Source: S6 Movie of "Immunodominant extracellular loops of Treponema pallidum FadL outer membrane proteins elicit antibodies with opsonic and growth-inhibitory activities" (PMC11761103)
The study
The authors test whether sera from infected rabbits and mice, and antisera raised against extracellular loops of Treponema pallidum outer membrane proteins, act on live spirochetes, both with macrophages and in culture without macrophages.

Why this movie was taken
It belongs to the culture experiments. T. pallidum, Nichols strain, was grown for seven days at low oxygen with Sf1Ep cottontail rabbit epithelial cells in TpCM-2 medium containing 5% pooled mouse syphilitic serum (MSS), taken from C3H/HeJ mice 84 days after infection. The serum was heat-inactivated to remove complement activity. Companion movies show normal mouse serum and mouse antisera to other antigens. Single greyscale panel, darkfield microscopy, no fluorescent marker; brightness is scattered light. Whether the filmed sample came from the supernatant or the trypsin-released fraction is not stated. No clock or scale bar is visible; frame interval and pixel size are not given.

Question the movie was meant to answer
What do the spirochetes look like, and how do they move, after seven days with this serum?

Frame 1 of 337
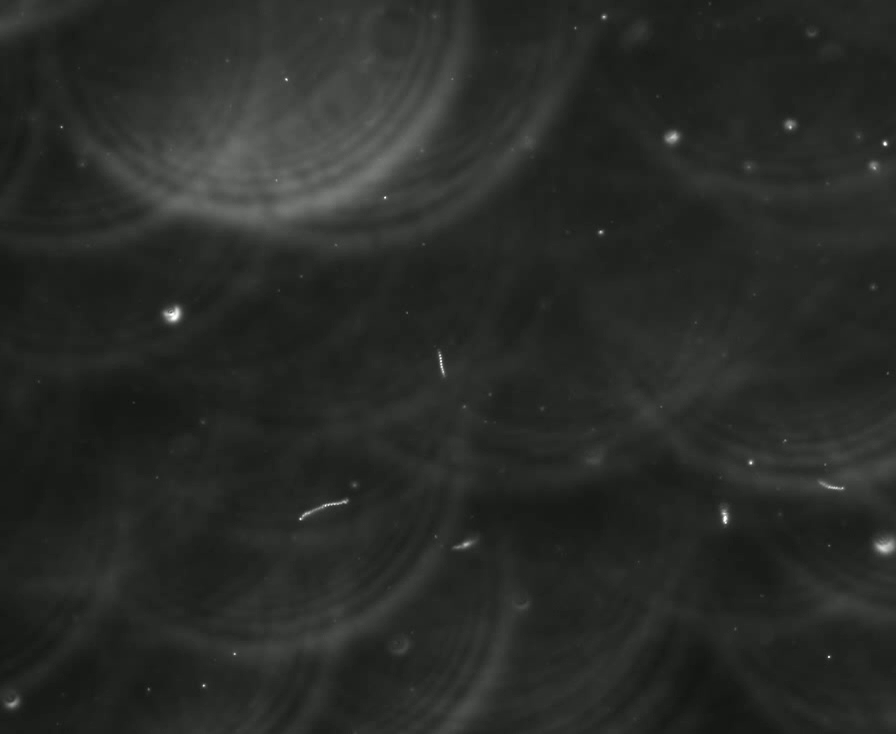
Treponema pallidum is a thin spiral bacterium whose flagella lie in the periplasm, wound around the cell cylinder beneath the outer membrane. In motile spirochetes, rotating these flagella makes the cell body spin and flex. The outer membrane is fragile and carries few exposed proteins, so antibodies have sparse targets, but those include proteins needed for nutrient uptake and for membrane upkeep. The treponeme depends on Sf1Ep cells to multiply in culture. With complement inactivated and no macrophages added, the experiment asks whether antibodies in the syphilitic serum can themselves impair growth, shape or movement.

After seven days, the few treponemes in this field lie singly, with no clumps that would suggest agglutination. At least two keep their helical form: light scattered from successive turns gives an evenly beaded line. One is long and gently bent, roughly twice the length of its straighter neighbour; it may be approaching division, or the neighbour may be tilted out of the focal plane. The shorter bright forms are probably tilted cells, though damaged ones are possible. The round bodies could be host-cell debris or vesicles. Sparse cells would fit poor growth, but one field without a control cannot show it, and a still frame cannot show motility.

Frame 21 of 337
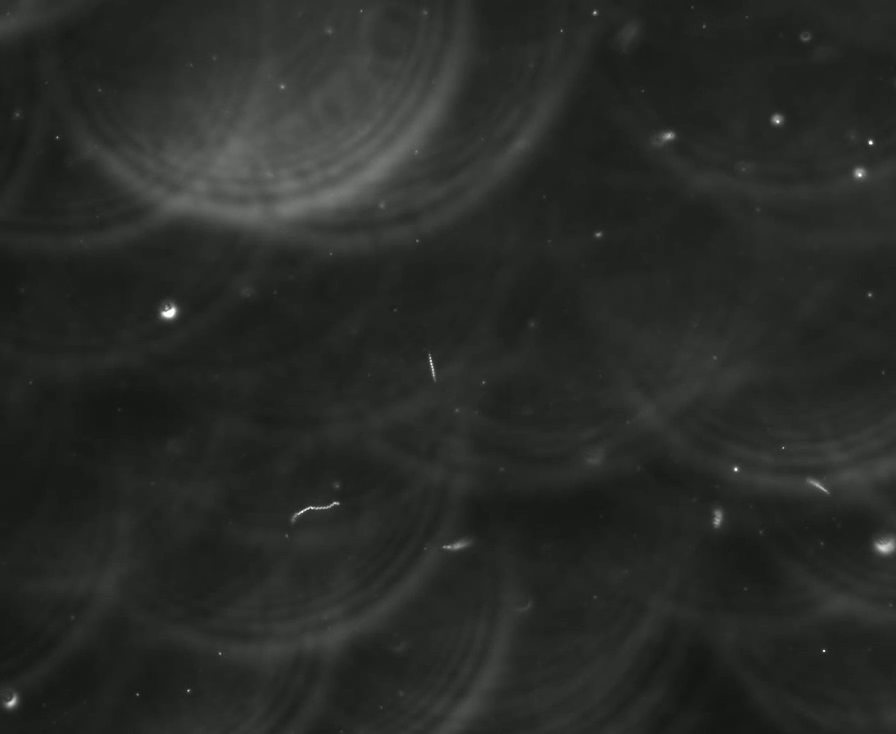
The long treponeme bends and stays flexible but does not swim. Its gentle bow deepens into an arch with a kink near mid-length, the down-drift end pointing down, while the fine beading of its helical turns persists. Drift of the medium cannot explain this change in shape. Rotation of the periplasmic flagella probably contributes, although thermal bending, or a curved cell rolling about its axis, could look similar.

The farther short treponeme changes faster, going from cup to arch and back and reaching an arch twice, about 12 frames apart. Such a repeat suits a curved cell turning over.

The straighter neighbour swings one way and back with little bending and keeps nearly the same length, which makes tilt a less likely reason for its shortness. Its helical bands shift along the body toward the end nearer the long cell, as a turning corkscrew's would, so this stiff cell is probably spinning. The long cell may be a pair that has not yet separated, but no septum is resolved.

All the treponemes shift with the surrounding particles, so this is mostly flow and none makes clear headway. The compact forms change outline as they turn, supporting tilted cells.

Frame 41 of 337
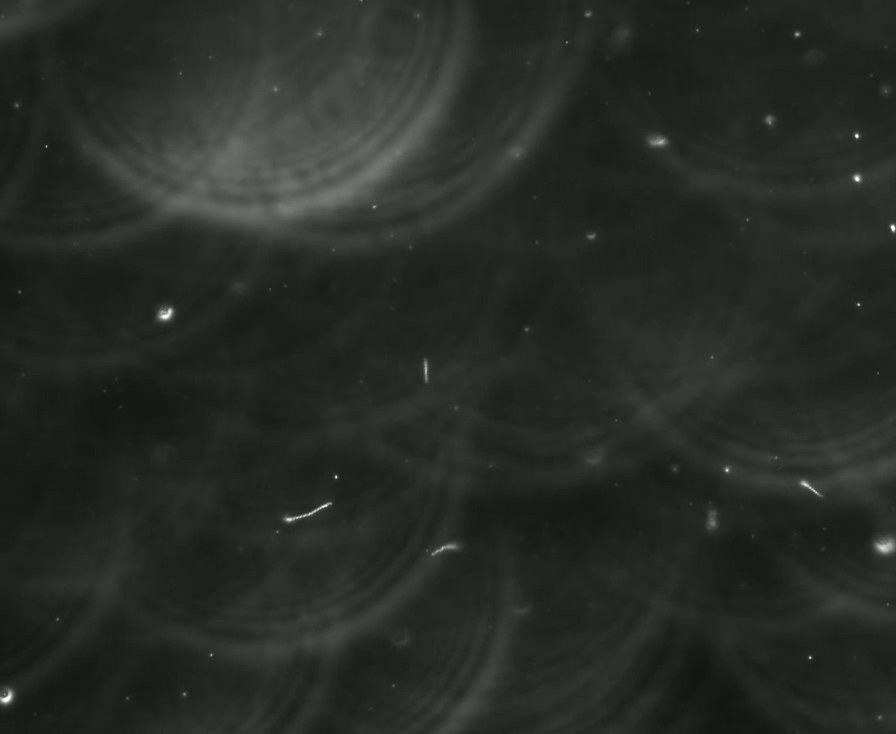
The long treponeme loses its arch and becomes an almost straight line while its helical beading persists, so the mid-length kink was not a fixed fold. That weakens the case for a hinge at a division site. As it straightens, the down-drift end scatters more light and stays near focus, as expected if a curved cell rolls a quarter turn and is seen edge-on; a simple unbending is also possible. Local membrane swelling at that end is unproven.

The farther short treponeme keeps passing from cup to arch and back, again about every 12 frames. The one nearest the long cell alternates between an arched and a straighter outline at a similar rate. Such regular repeats suit turning cells driven by periplasmic flagella better than Brownian motion, which should wander.

The straight neighbour fades, then brightens and ends slightly shorter, so tilt or depth may affect its apparent length. Its helical bands keep moving along the body the same way as before, which supports spinning about its axis.

All these treponemes still move with the nearby particles, with no clear swimming of their own.

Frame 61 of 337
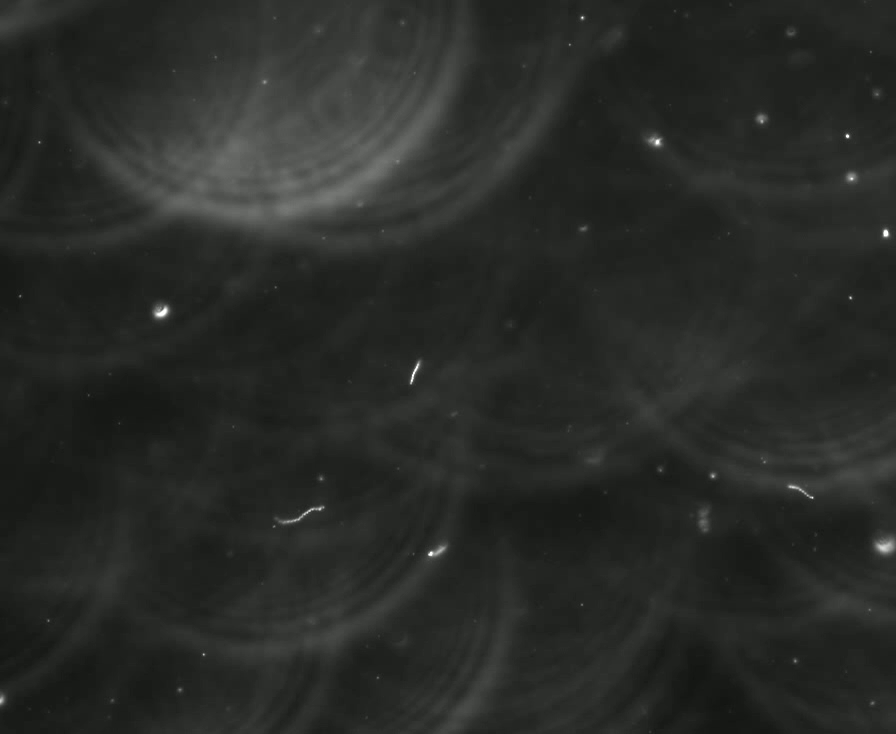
The long treponeme turns its curve over. The almost straight, bright-ended outline becomes an S with the down-drift end turned up, the mirror image of the arch it showed at frame 21, and it holds this shape. The bright end meanwhile fades and spreads into finely beaded turns. These changes occur together, so the cell probably keeps a standing curve and rolls about its axis: arch, edge-on, mirrored curve. A bend that switches side could also give the mirror image. Fading of the end argues against lasting membrane swelling there.

The shorter treponeme nearest it shrinks to a compact bright body late in the interval, probably by tipping toward the optical axis or folding, as such loss of length is too abrupt for growth or decay. The farther short cell goes on cycling through cup and arch, and the straight neighbour stays nearly rigid as it swings through upright, its helical bands running one way.

The compact bright form beside the farther short cell spreads into a blurred body with cross-bands, probably helical turns of a treponeme tilted steeply through the focal plane.

Treponemes and particles drift the same way. Turning is now well supported; swimming or a serum effect is not.

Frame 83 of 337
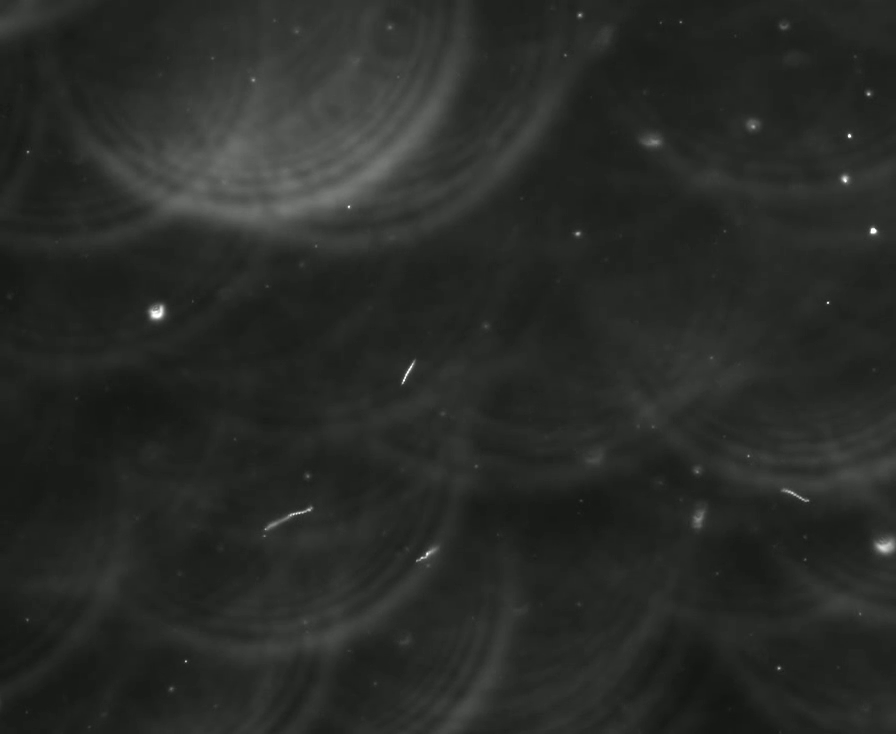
The long treponeme again goes from its S to nearly straight, keeping its length, but this straight view differs from the one near frame 40. Then the down-drift half was bright and near focus; now it loses its sharp beading while the other half stays crisp. A rolling curved cell would show exactly two such edge-on views, with that half on opposite sides of the focal plane. This favours rolling over simple bending within the field. If the roll continues one way, the arch of frame 21 should come next; if the cell only rocks, the S should return through the bright-ended view.

The shorter treponeme nearest it reopens from its compact form into a beaded, hooked line, condenses briefly, then extends again, so its shortening was reversible tipping or folding, not collapse into a round body. The farther short cell now swaps cup and arch about every eight frames. The straight neighbour keeps its helix and length, and its flicker comes with helical bands that run steadily along it one way, strong evidence that it spins.

The treponemes still drift with nearby particles without clear swimming. Helices that turn after seven days argue against loss of shape or of all activity in these cells, but cannot establish an intact outer membrane.

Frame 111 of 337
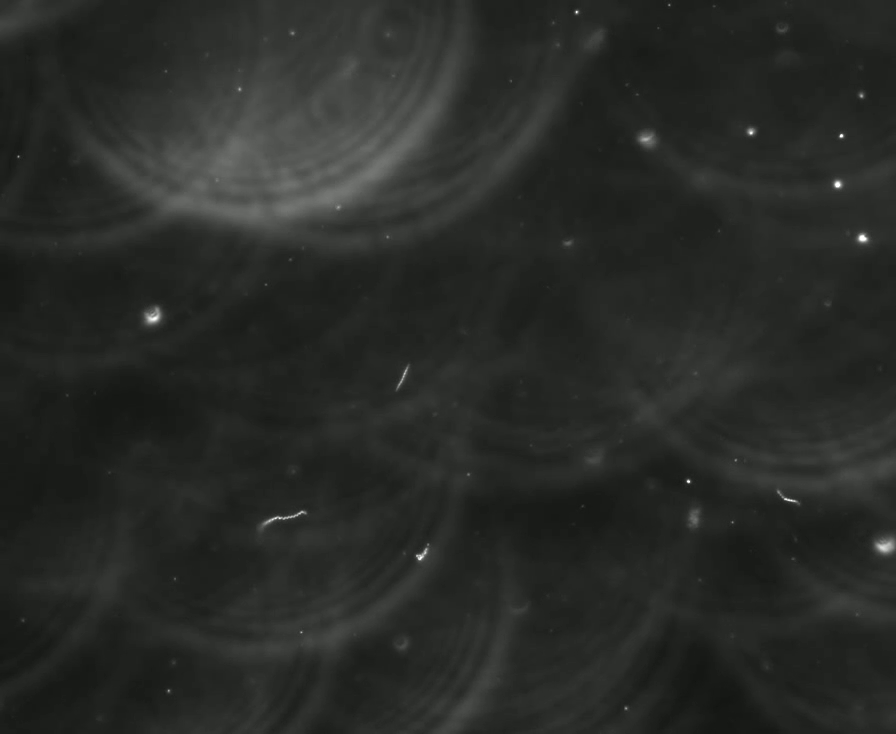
The long treponeme completes a full turn. From the nearly straight view with its down-drift half blurred, it re-forms the arch of frame 21, the mirror image of its S at frame 61, and the helical beading persists. It has now gone through arch, bright-ended straight, S, blurred straight and arch again, about 90 frames from one arch to the next. That order fits one-way rolling of a cell with a standing curve and speaks against rocking, which would have retraced its steps. Periplasmic flagella could drive it; a single turn does not yet exclude chance.

The farther short treponeme turns over much faster, passing from cup to arch and back about every eight frames. The short cell nearest the long one alternates between compact and extended. The straight neighbour dims and brightens as its helical bands keep travelling one way, so it looks inert only because it has little bend to show.

All four drift with nearby particles, so turning in place does not become swimming. The bright round body stays compact, unlike a tipping treponeme, and is probably a vesicle or debris, though a coiled or rounded-up cell is possible.

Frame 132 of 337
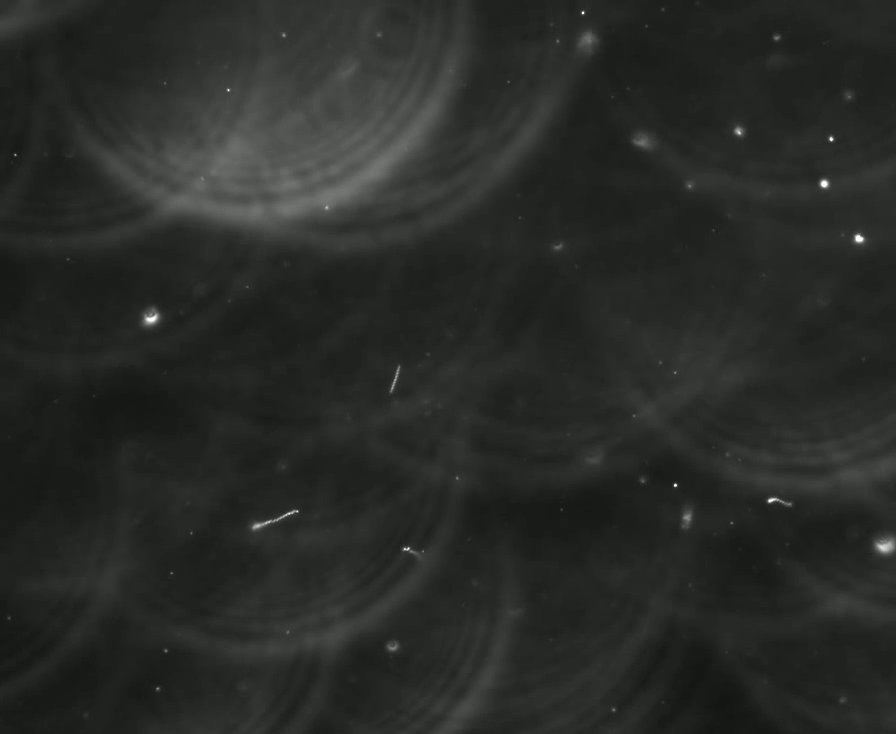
The long treponeme starts a second turn by the same route as the first. It holds its arch, then straightens with the down-drift end bright and near focus, as it did between frames 21 and 41. Repetition of this edge-on view, rather than the blurred one it had just left, supports a curved cell rolling onward and not membrane swelling at that end.

The farther short treponeme keeps its rhythm of cup, straight and arch, about eight frames for each cycle. A cell rocking slightly with a fixed bend would not reverse its curve so regularly, so it probably rolls over or bends actively; periplasmic flagella could drive either. The short cell nearest the long one opens from its compact form into a thin, kinked line with one bright end. The straight neighbour swings slowly while its helical bands continue to run one way.

All four still drift with small particles and do not clearly swim. The round body barely drifts and shows a rim with a bright crescent, which suits a vesicle or debris in slower fluid, though defocus can also produce rings.

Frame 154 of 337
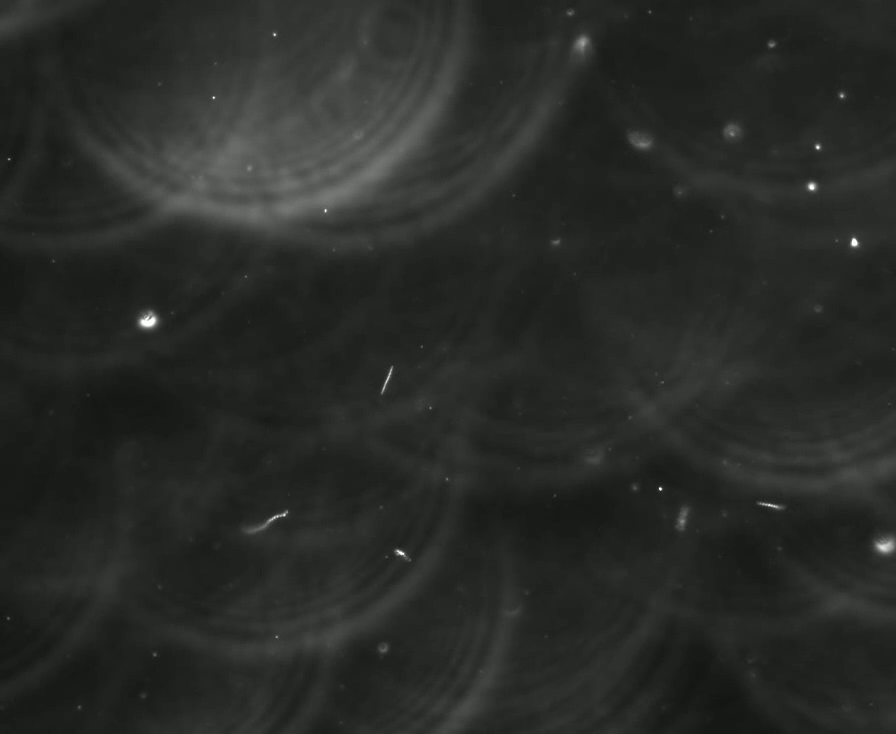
The long treponeme again reaches the mirrored S, with its down-drift half turned up, after the bright-ended straight view. This is the same order as in its first turn, so the cell continues to roll one way. The bright end fades and blurs as that half leaves the focal plane.

The short treponeme nearest it bends sharply at mid-length rather than merely tipping. It opens into a shallow inverted V, straightens, folds into a sharper V with both arms visible, then shortens to a bright spot with a faint tail. Its arched outline has returned about every 14 frames since early in the movie, so turning of a kinked cell probably contributes. A flexible midpoint would fit a dividing pair or a locally weakened cell cylinder, but no septum or damage is resolved.

The straight neighbour keeps its length while its helical beading merges into a smooth line and returns; the bands travel one way, so this is spinning with some change of focus. The farther short treponeme still cycles about every eight frames with smaller bends.

All four drift with the particles, so turning and flexing give no clear swimming.

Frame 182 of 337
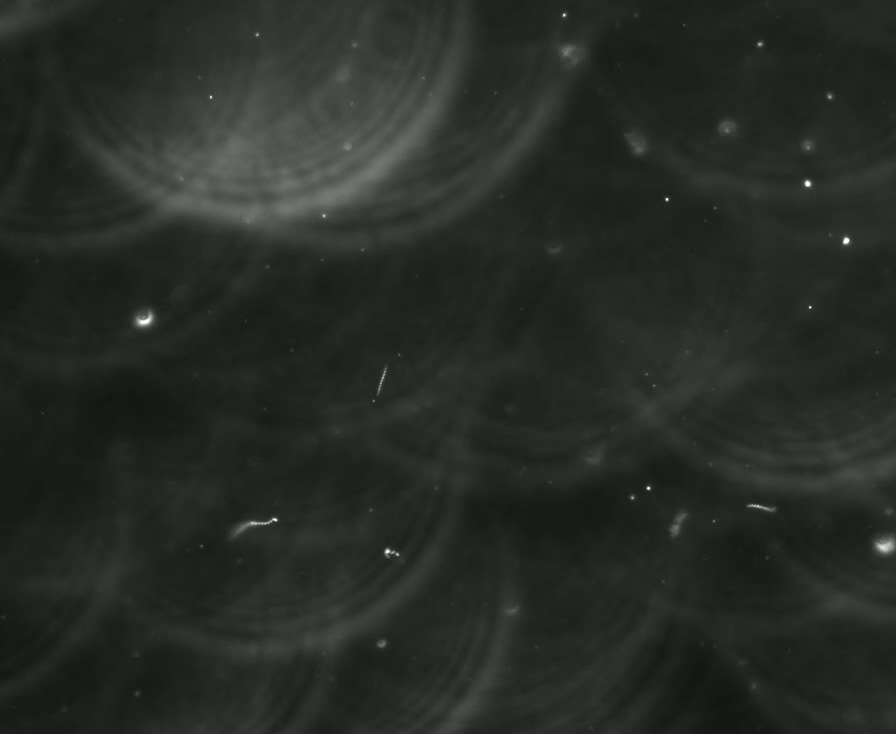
The long treponeme nears the end of its second full turn. Its S flattens to nearly straight by mid-interval with the down-drift half blurred; then that half bends downward and the sharp half levels out with a slight upturn at its tip, giving the arch again. The same succession ran between frames 61 and 111. Two turns in one order, with the two straight views always alternating, are hard to explain by thermal rocking, which should reverse at random. Periplasmic flagella are the likely drive, and other work describes the whole spirochete cell body rotating as they turn (PMC8609358).

The farther short treponeme also reverses, from arch to cup to straight, about ten times faster. A shorter body meets less drag as it turns, which may be part of the reason. The short treponeme nearest the long one extends into a beaded rod, then folds again. The straight neighbour alternates between beaded and smooth as its helical bands move along it, still one way.

All drift with the particles, so turning does not produce clear swimming.

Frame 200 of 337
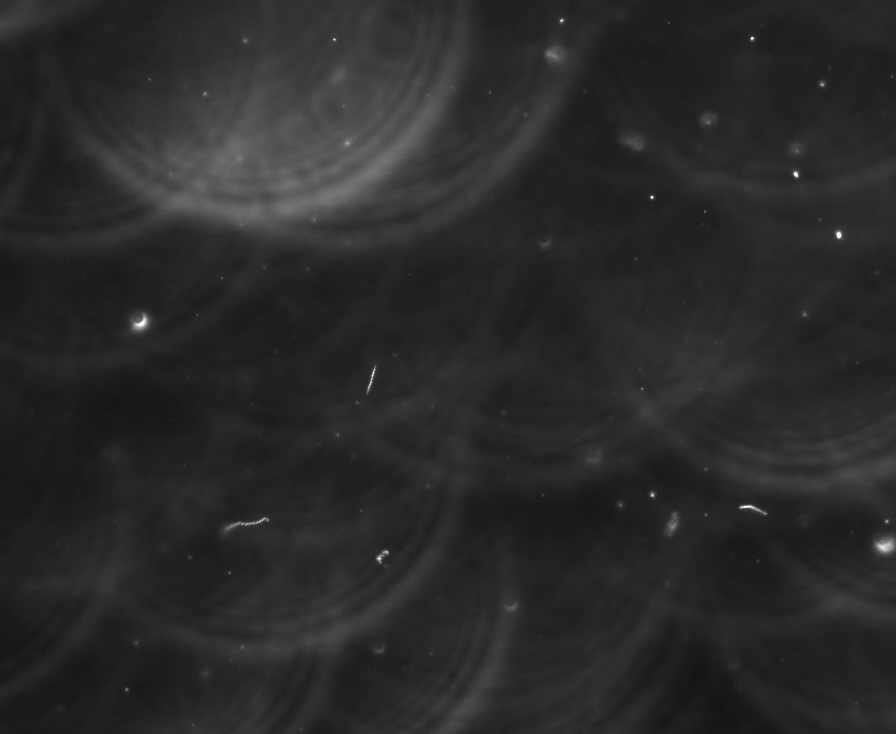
The long treponeme holds its arch and continues its roll. Its down-drift half still points down while the other half lies nearly level. By the end, helical beading is clear along most of the body, including much of the half that had been blurred, so that half has risen or sunk back toward focus. The arch of frames 97 to 118 also began with that half blurred and ended with it sharper, as expected when a curved cell turns the same way each time. The pause in outline is therefore part of the cycle: near face-on, the projected curve changes little while the halves move in depth.

The farther short treponeme goes from cup to arch and back again. The short cell nearest the long one extends, hooks, condenses and reopens as a beaded hook pointing a different way, so it turns as well as folds. The straight neighbour swings upright, dims, then tilts back with its beading visible.

All four still drift in the prevailing particle direction. These cells turn and flex without clear swimming, and this movie alone cannot assign that to the syphilitic serum.

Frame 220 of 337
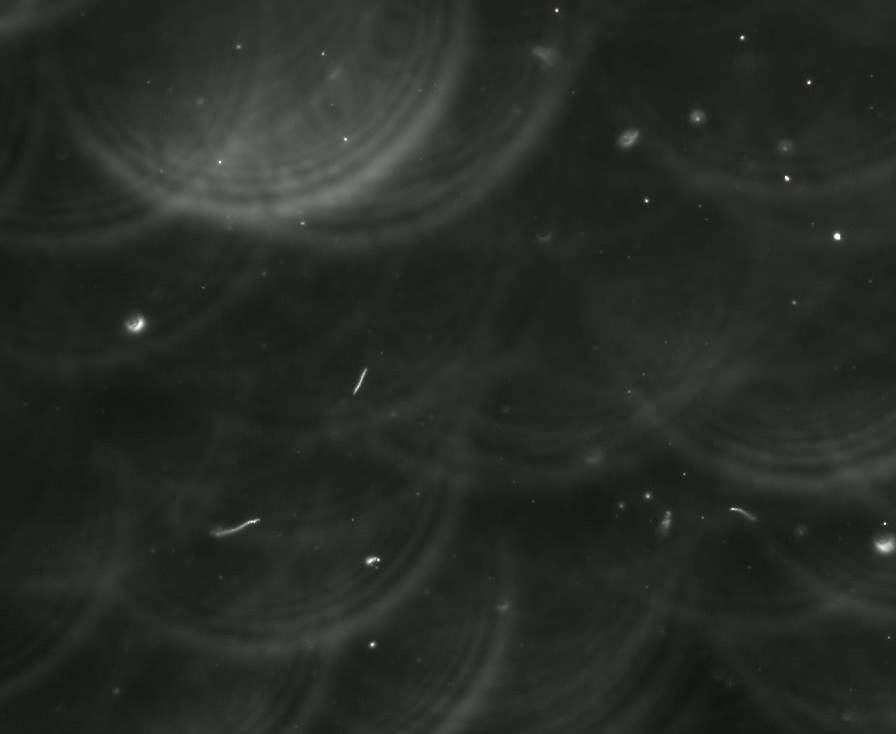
The long treponeme begins a third turn. Its arch straightens with the down-drift end bright and near focus, then becomes the mirrored S with that end turned up. It passed through the same steps between frames 111 and 154, so the curve is rolling on rather than retreating. Alternating bends that always took the halves through focus in this order would need the same kind of turning drive, most likely the flagella.

The farther short treponeme flips between arch and cup within a few frames, still far faster than the long cell. The one nearest the long cell stays compact, changing outline without fully extending. The straight neighbour tilts while its beading merges into a smooth, brighter line; its helical bands still run one way, so the helix is spinning and partly leaving focus.

A small drifting particle shrinks from ring to point, so rings can come from defocus alone, which leaves the round body's own rings of little use for identifying it. All four treponemes keep drifting with the particles without clear swimming.

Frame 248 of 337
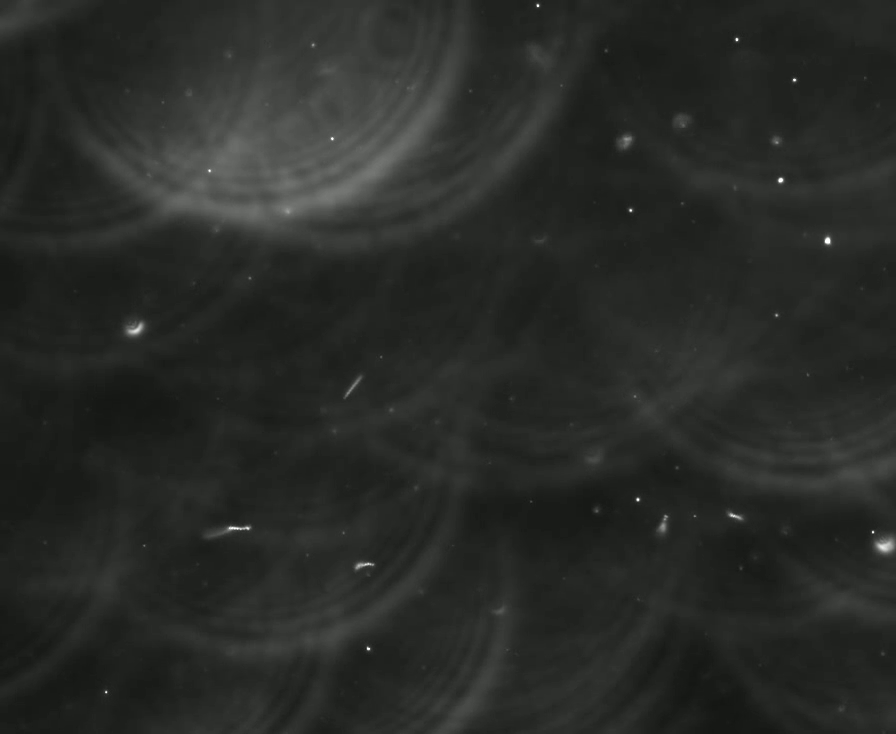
The long treponeme carries its third turn through the mirrored S to the second straight view. It holds the S at first; then the sharp half levels out and scatters light strongly from its helical turns, while the down-drift half stays faint and blurred. This is the edge-on view with that half out of focus, which came before the arch in both earlier turns. The order still supports one-way rolling, with flagella the likely drive.

The short treponeme nearest it stays compact, then opens into a beaded, hooked line, so it keeps its flexibility and helix. The farther short one continues to swap arch and cup about every eight frames and ends shorter, probably tilted toward the optical axis. The straight neighbour swings without bending, and its helical bands still move one way.

The cross-banded form beside the farther short cell now has one end drawn into a sharp, dotted tip while the other stays blurred, as a helix sloping through the focal plane would. The round body's inner markings run parallel to its bright rim and resemble defocus fringes.

All four clearly helical treponemes keep pace with the drifting particles, without clear swimming.

